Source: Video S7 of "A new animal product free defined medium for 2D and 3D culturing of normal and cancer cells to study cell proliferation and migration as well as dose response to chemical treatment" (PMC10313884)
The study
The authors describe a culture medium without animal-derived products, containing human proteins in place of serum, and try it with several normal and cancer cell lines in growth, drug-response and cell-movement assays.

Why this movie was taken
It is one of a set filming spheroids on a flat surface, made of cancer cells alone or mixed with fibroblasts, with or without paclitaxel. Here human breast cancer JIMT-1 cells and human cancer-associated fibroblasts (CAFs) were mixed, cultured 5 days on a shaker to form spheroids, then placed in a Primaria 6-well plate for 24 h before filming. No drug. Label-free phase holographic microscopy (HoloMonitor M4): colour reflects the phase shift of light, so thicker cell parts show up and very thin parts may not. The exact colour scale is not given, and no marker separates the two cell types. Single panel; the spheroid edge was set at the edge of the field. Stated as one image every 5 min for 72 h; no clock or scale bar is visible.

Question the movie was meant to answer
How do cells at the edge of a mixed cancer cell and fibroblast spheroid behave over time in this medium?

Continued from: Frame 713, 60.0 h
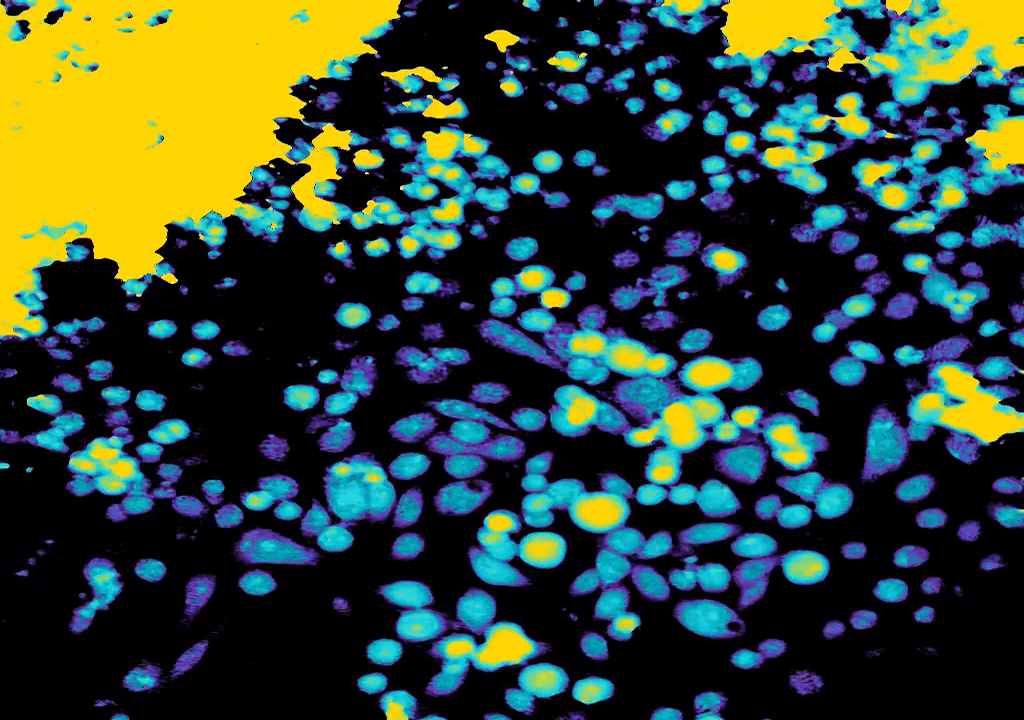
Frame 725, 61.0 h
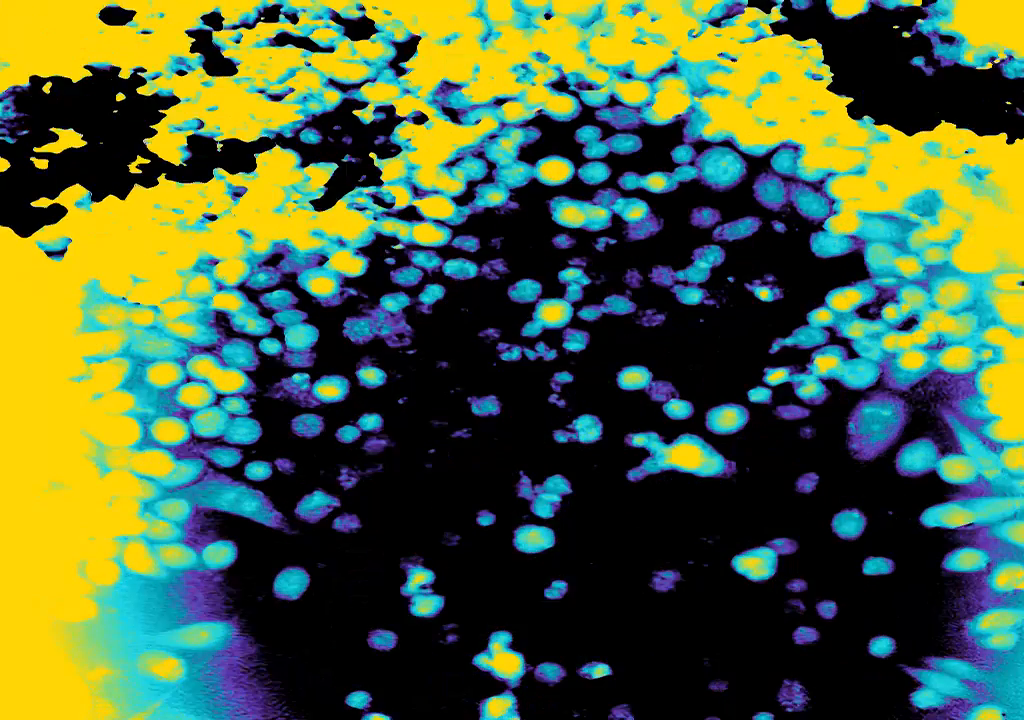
The outgrowth makes only local rearrangements in this hour, and the apparent emptying of its centre at 61.0 h is not a mass loss or retreat of cells. Densely scattered cells were still present about ten minutes earlier, and the centre dims just as both flanks brighten broadly, including over bare ground. Crawling, detachment or death would not do this together; a phase-background error would, leaving mainly the thicker cells detectable.

Within the middle group, the rounded cells around the broad flat cell begin to regather by 60.2 h, and a thick core remains at 61.0 h, so its opening at 60.0 h was reversible. Nearer the front, two thick rounded cells come together by 60.7 h. Cell-cell adhesion probably captures neighbours once they touch, with tension from the flat cell, whichever type it is, possibly helping in the middle. The front clump gains no clear ground, so its earlier advance has paused. No division can be confirmed in this hour.

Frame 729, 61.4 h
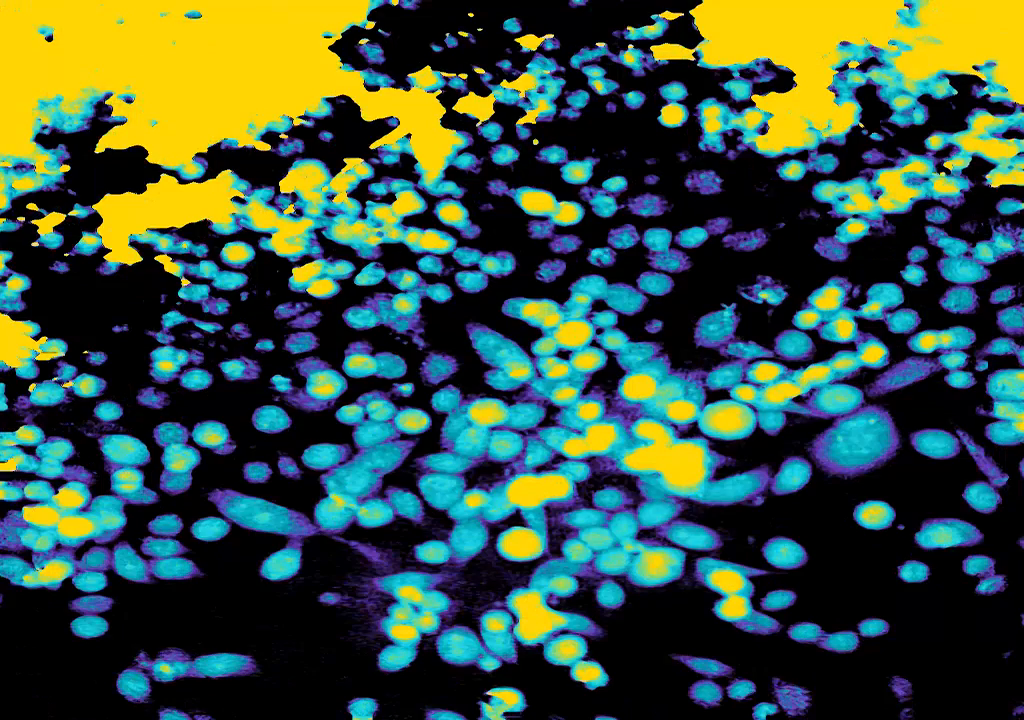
The outgrowth's centre is intact and is one of its most crowded zones, where rounded cells lie on and against flat ones. Dozens of cells reappear there within about 20 minutes, many close to where faint remnants persisted, which crawling or division could not achieve; this confirms that the emptying at 61.0 h was a phase error.

The middle group keeps its thick core in place. Around the core and toward the front, broad cells and thin, fringed lamellae are now detectable, and one flat cell trails a fine process toward its neighbours. These could be fibroblasts or well-spread JIMT-1 cells; either could anchor the rounded cells through its adhesions, although overlap alone cannot prove attachment. Toward one flank, rounded cells form a chain beside a spindle cell, probably by adhering to one another or sharing its path.

The front clump shifts about one cell diameter back toward the spheroid while a thick cell just ahead of it stays put, so its outward progress is not sustained. Patchy reconstruction still makes the margin unreadable for supply or division.

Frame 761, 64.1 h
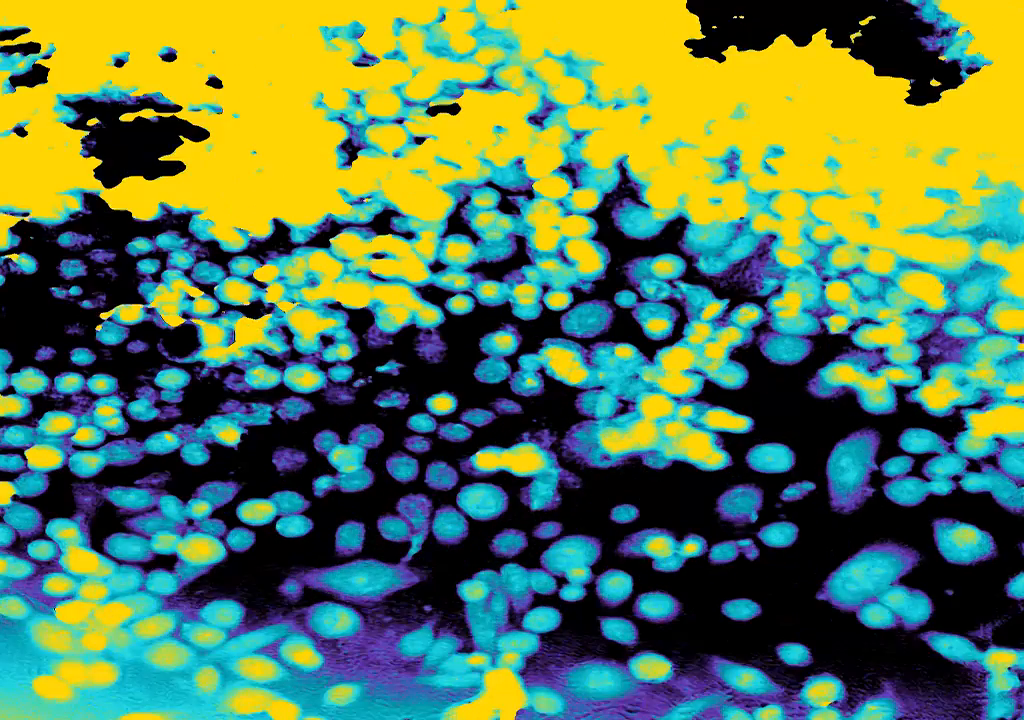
The outgrowth keeps its cohesive core while individual flat cells crawl outward around it. The middle group tightens into a thick clump by 62.7 h and still holds at 64.1 h, while a smaller clump at its flank stands apart from 63.7 h. Cell-cell adhesion probably holds both, with the split perhaps reflecting tension from flat cells beneath.

A large flat cell beside the group advances about three oval-cell diameters, changing from rounded to elongated; a second occupies roughly its former position. Both probably remake their adhesions as they crawl; their type is uncertain, and ovals do not follow in file. Another flat cell shifts from spindle to multipolar around 62.3-63.1 h and back to spindle by 64.1 h, as protrusions probably compete and retract.

Thick cells at the front, probably the clump that slipped back earlier, move outward again by about three diameters to the field's border. The margin's swings and the glow over bare ground reflect phase error, so supply and division remain unresolved.

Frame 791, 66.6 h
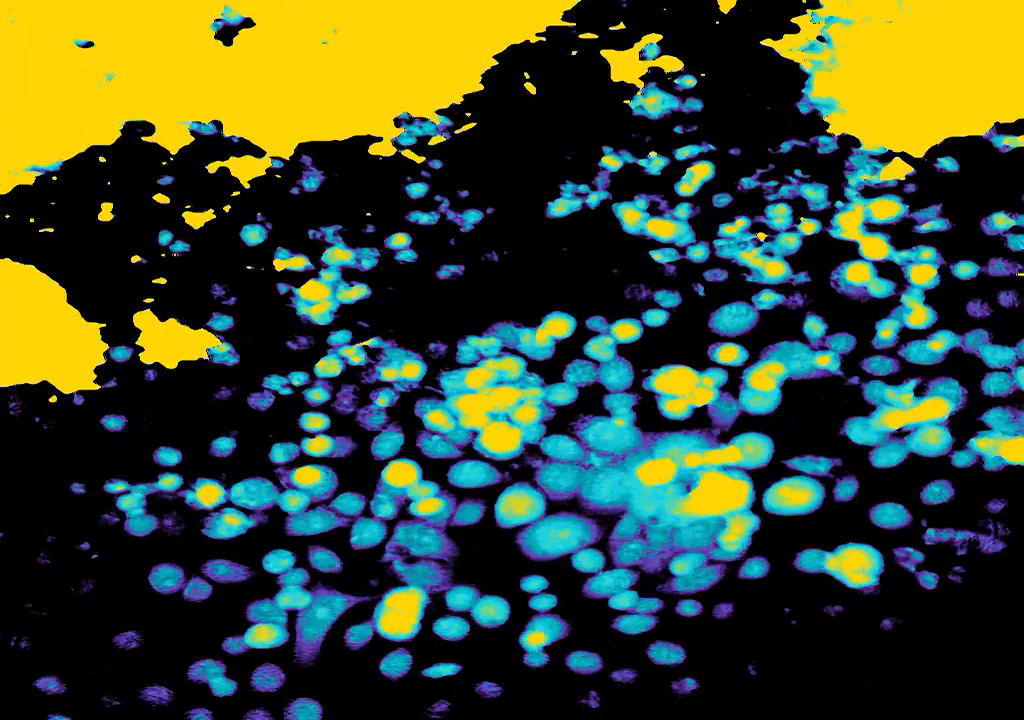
The outgrowth shows opposing movements among its cohesive groups. The middle clump's thick core shifts outward by about one cell diameter and becomes smaller, while a broad flat cell extends fringed lamellae beside it from 64.9 h. By 66.6 h thick cells still lie on or against this flat area. The flat cell, of either type, probably supplies anchorage or traction, though the rounded cells could be moving themselves. Another rounded-cell clump tightens nearby at 66.6 h, probably through cell-cell adhesion.

The front clump does not keep its gain: after 64.9 h it slides about three diameters back toward the spheroid and nearly two sideways, ending beside a spindle-to-multipolar flat cell that had itself moved outward. One advancing flat cell's place is taken by a thick body from 64.9 h. Neighbours piling onto it or detachment are possible. Mitotic rounding is less likely, because the body is still thick and undivided at 66.6 h and the one division whose rounding was followed earlier in this outgrowth took about two hours.

The centre's fading at 65.3 h reverses by 65.8 h, and the late thinning near the margin is similarly abrupt, so phase error is likelier than cell loss.

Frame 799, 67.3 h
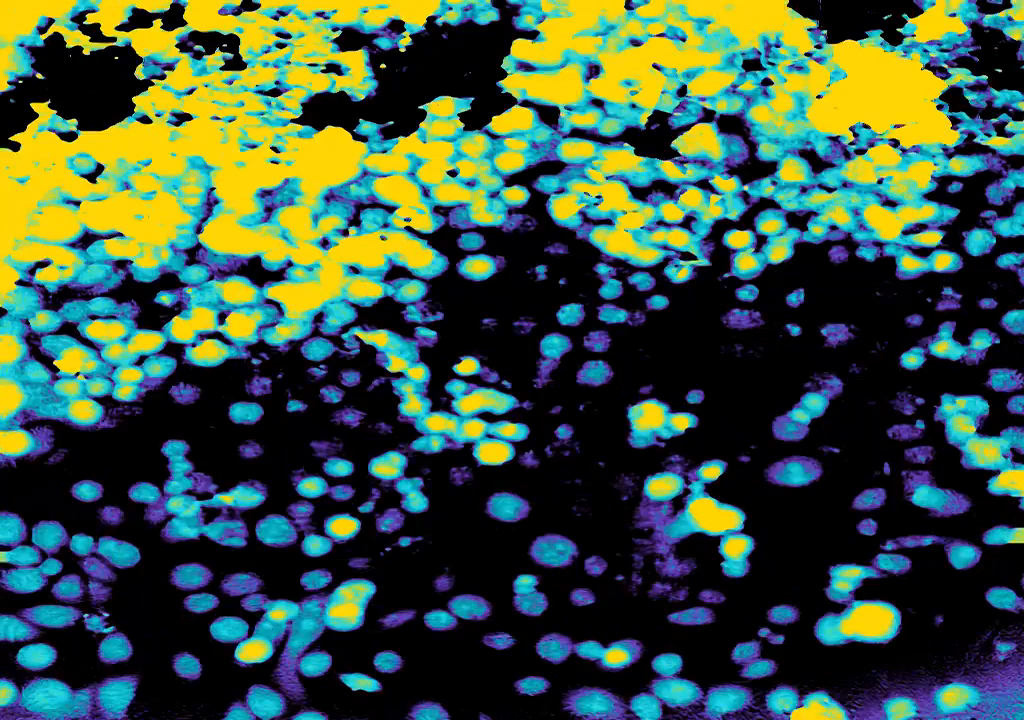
The outgrowth remains a crowded population of mostly rounded cells, with small cohesive groups still rearranging. Many cells reappear beside the margin within about ten minutes, so their absence at 66.6 h was a phase error. Tightly packed rounded cells become distinguishable there by 67.0-67.3 h, but patchy reconstruction still cannot separate fresh supply from division. The abrupt fading of the centre at 67.3 h, as the margin brightens, is likewise not evidence of cell loss.

The middle core draws out into a curved chain by 67.0 h, before that fading. The flat cells beneath are probably pulling on it, or its rounded cells are crawling apart. The neighbouring clump also looks looser, though fading exaggerates its gaps.

Nearer the front, a thick body shifts about one to two diameters sideways to lie against the spindle cell, which lengthens outward; its type is uncertain. Adhesion could hold the pair, but chance overlap remains possible. On the opposite flank, another thick body advances outward by a similar distance and is still undivided.

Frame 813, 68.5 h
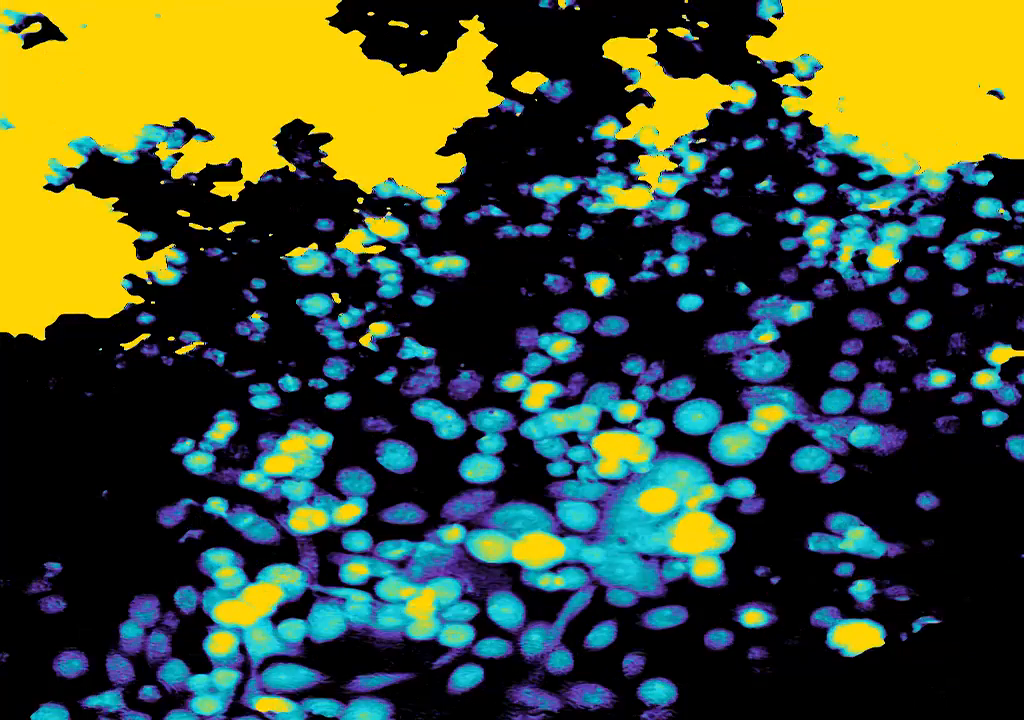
The outgrowth keeps its cells while small groups shift sideways and tighten. Two neighbouring ovals beside the broad flat cell draw together until they touch by 68.3 h, and one thickens. Adhesion probably holds them; the thickening could be partial rounding or overlap, and no daughters appear. The flat cell persists beneath or against its thick rounded cells, with a slender process running from its side toward the front by 68.5 h. Its anchorage could explain why this core moves by less than one diameter. It may be a fibroblast or a spread JIMT-1 cell.

Nearer the front, an elongated thick body slides about three diameters sideways, mostly after 67.7 h. A spindle cell remains close, consistent with the pair travelling together by adhesion. Rounded cells farther back appear to shift the same way, though individual identities are uncertain.

The margin resolves into densely packed rounded cells at 68.0 h, then becomes unreadable again, and the flank empties with it. This is the recurring phase error, so it shows neither spheroid growth nor cell loss.

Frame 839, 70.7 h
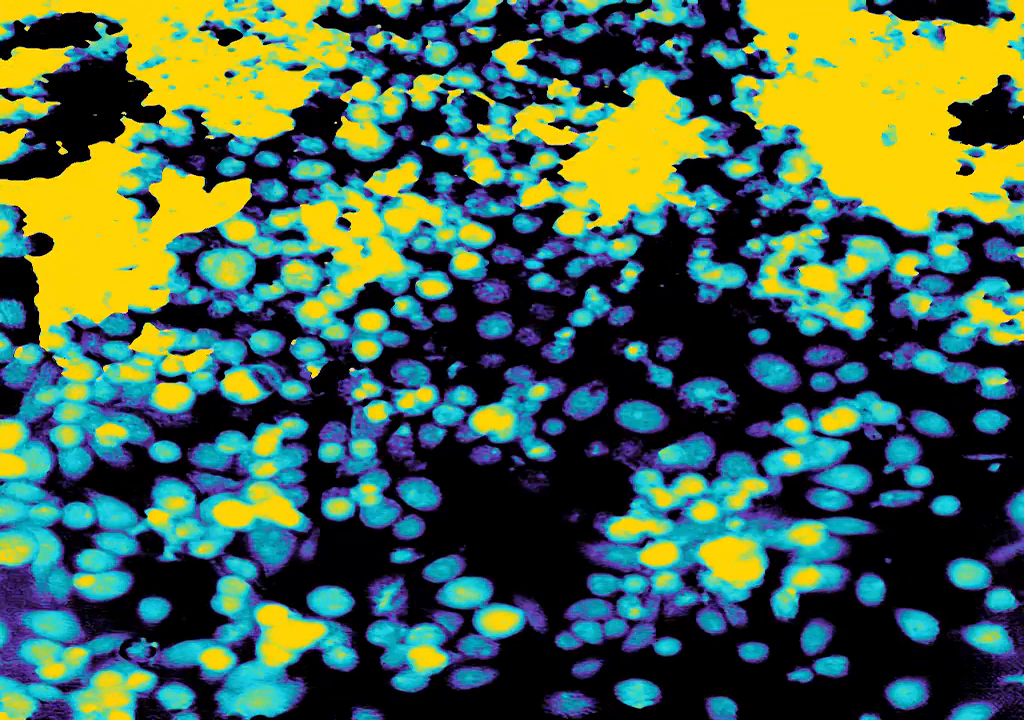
The outgrowth behaves as separate crawling units beside a persistent, loosened core. The thick body near the front travels about five oval-cell diameters sideways and three back toward the spheroid, steadily from 68.5 to 69.9 h, then leaves the field. Spindle cells close to it early could be hauling it, though its own motility is possible; field drift cannot explain a shift this large, because the core moves far less. The body has stayed thick since about 64.9 h without splitting, so it is unlikely to be one cell in an ordinary mitosis and is probably several cells or a rounded, weakly attached one.

The core keeps its thickest cells, displaced by one to two diameters, some of which may be drift. The broad flat cell beneath is clear until 69.6 h, then becomes hard to detect, leaving rounded and elongated cells arranged around the core. It may have retracted, but background fading could hide its thin lamella. A gap opens beside the core as neighbouring thick cells shift outward, though thin cells may lie undetected there.

Densely packed rounded cells reappear beside the margin by 69.9-70.3 h. This again shows reconstruction recovering rather than sudden supply, and no division can be confirmed in this interval.

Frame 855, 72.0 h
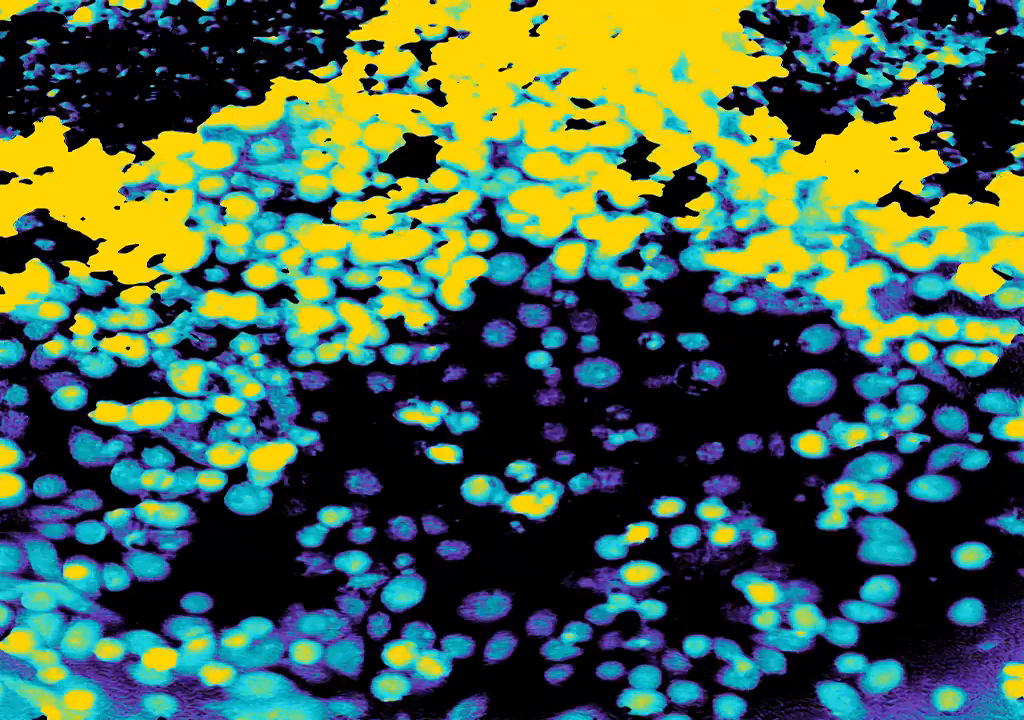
The outgrowth ends the recording still exchanging cohesion for single-cell crawling. The middle core loosens: its thick mass elongates by about 71.3 h, then resolves by 71.7-71.8 h into separate rounded cells that still lie on or around a broad flat cell. The flat cell, a fibroblast or a spread JIMT-1 cell, is detectable here from 70.9 to 71.8 h, so its earlier disappearance was a detection failure rather than retraction. Its traction may have pulled the core open, though the rounded cells could have crawled apart. The thinner, emptier centre at 72.0 h appears within ten minutes while the margin brightens, so that last step is phase error and not further dispersal.

Meanwhile a small group between core and margin advances about two oval-cell diameters into the gap and loosens at its edge. A mottled neighbour stays almost in place, so this is real movement rather than field drift.

Repeated recovery of crowded cells near the margin shows that the spheroid's border zone remains densely populated. Over 72 h these edge cells spread as a loose, mixed population with reversible clumps, never a closed sheet. Division took part earlier, but its share of the final crowding cannot be counted in these frames.

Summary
A mixed spheroid of JIMT-1 cells and fibroblasts spreads when its edge cells exchange cell-cell adhesion for attachment to the plate, probably through integrins, and crawl by actin-driven protrusion. At 0 h dozens of cells already lay beyond the margin. Two fast, polarised cells crossed the field by about 12 h, while compact ovals, probably JIMT-1, advanced more slowly. The central front reached the far border by 35.9 h and the lagging stretches had filled by 43.5 h.

Cells also divided within the outgrowth. At the front, one broad cell rounded at 15.5 h and gave two daughters by 17.4 h, and at least nine other divisions were clear between 10.5 and 48.9 h.

Large flat and spindle cells repeatedly aligned into strands or bands and then came apart. They may be fibroblasts, but JIMT-1 cells filmed alone in this medium take the same shapes. Rounded cells gathered on or against them into thick clumps that split and regrouped. One clump moved outward as a unit from 43.5 h and left by 52.3 h. The last long-lived core loosened into separate cells around a flat cell by 71.8 h. Crowding grew throughout, from division and probably supply from the spheroid in unknown shares. Phase errors caused the sudden apparent losses and gains near the margin and in the late centre.

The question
The movie answers partly. In this medium, without drug, edge cells stay motile for 72 h, divide, and colonise the bare plastic as loose singles and reversible clumps, not as a closed sheet. Frames at 0, 35.9 and 60.0 h show the spread; 15.5-17.4 h shows a full division; 35.9 and 66.6 h show rounded cells clustered on flat ones.

It cannot establish which cell type leads or whether fibroblasts help cancer cells move, because neither type is marked and shape does not separate them. Division cannot be counted in the crowded late frames, and late margin frames are unreliable. The JIMT-1-only spheroid's front covered only about half its field by 48 h, whereas the mixed front crossed its field by about 36 h. This fits help from fibroblasts, but with one spheroid each, spheroid size and placement could explain it. A single recording also cannot show that the medium causes this behaviour.

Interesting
1. Rounded cells repeatedly clustered on or against broad flat cells (35.9, 66.6 h), and several clumps later opened. Flat cells may act as both anchor and source of tension. The association is fairly clear, the mechanism and cell type uncertain. Label each cell type, use traction force microscopy, and inhibit myosin II or block cadherins.

2. A central clump travelled about eight oval-cell diameters outward (43.5-48.4 h), while a flank clump later made no outward gain. Cohesion alone may not set direction; traction from attached cells might. The movement is well supported, its cause a guess. Track labelled clumps and ablate the attached flat cell.

3. Flat cells formed aligned bands that broke up within hours (around 4.6-13.7 h and 31.6-41 h). JIMT-1 cells alone form similar flat islands with rounded cells on top, so the bands may be epithelial islands rather than fibroblasts. Their contacts or the matrix beneath may be too weak to hold tension. The cycle is moderately certain, the rest speculative. Stain for keratin and fibroblast markers after filming, image focal adhesions and fibronectin, and compare with serum medium or fibronectin-coated plates.

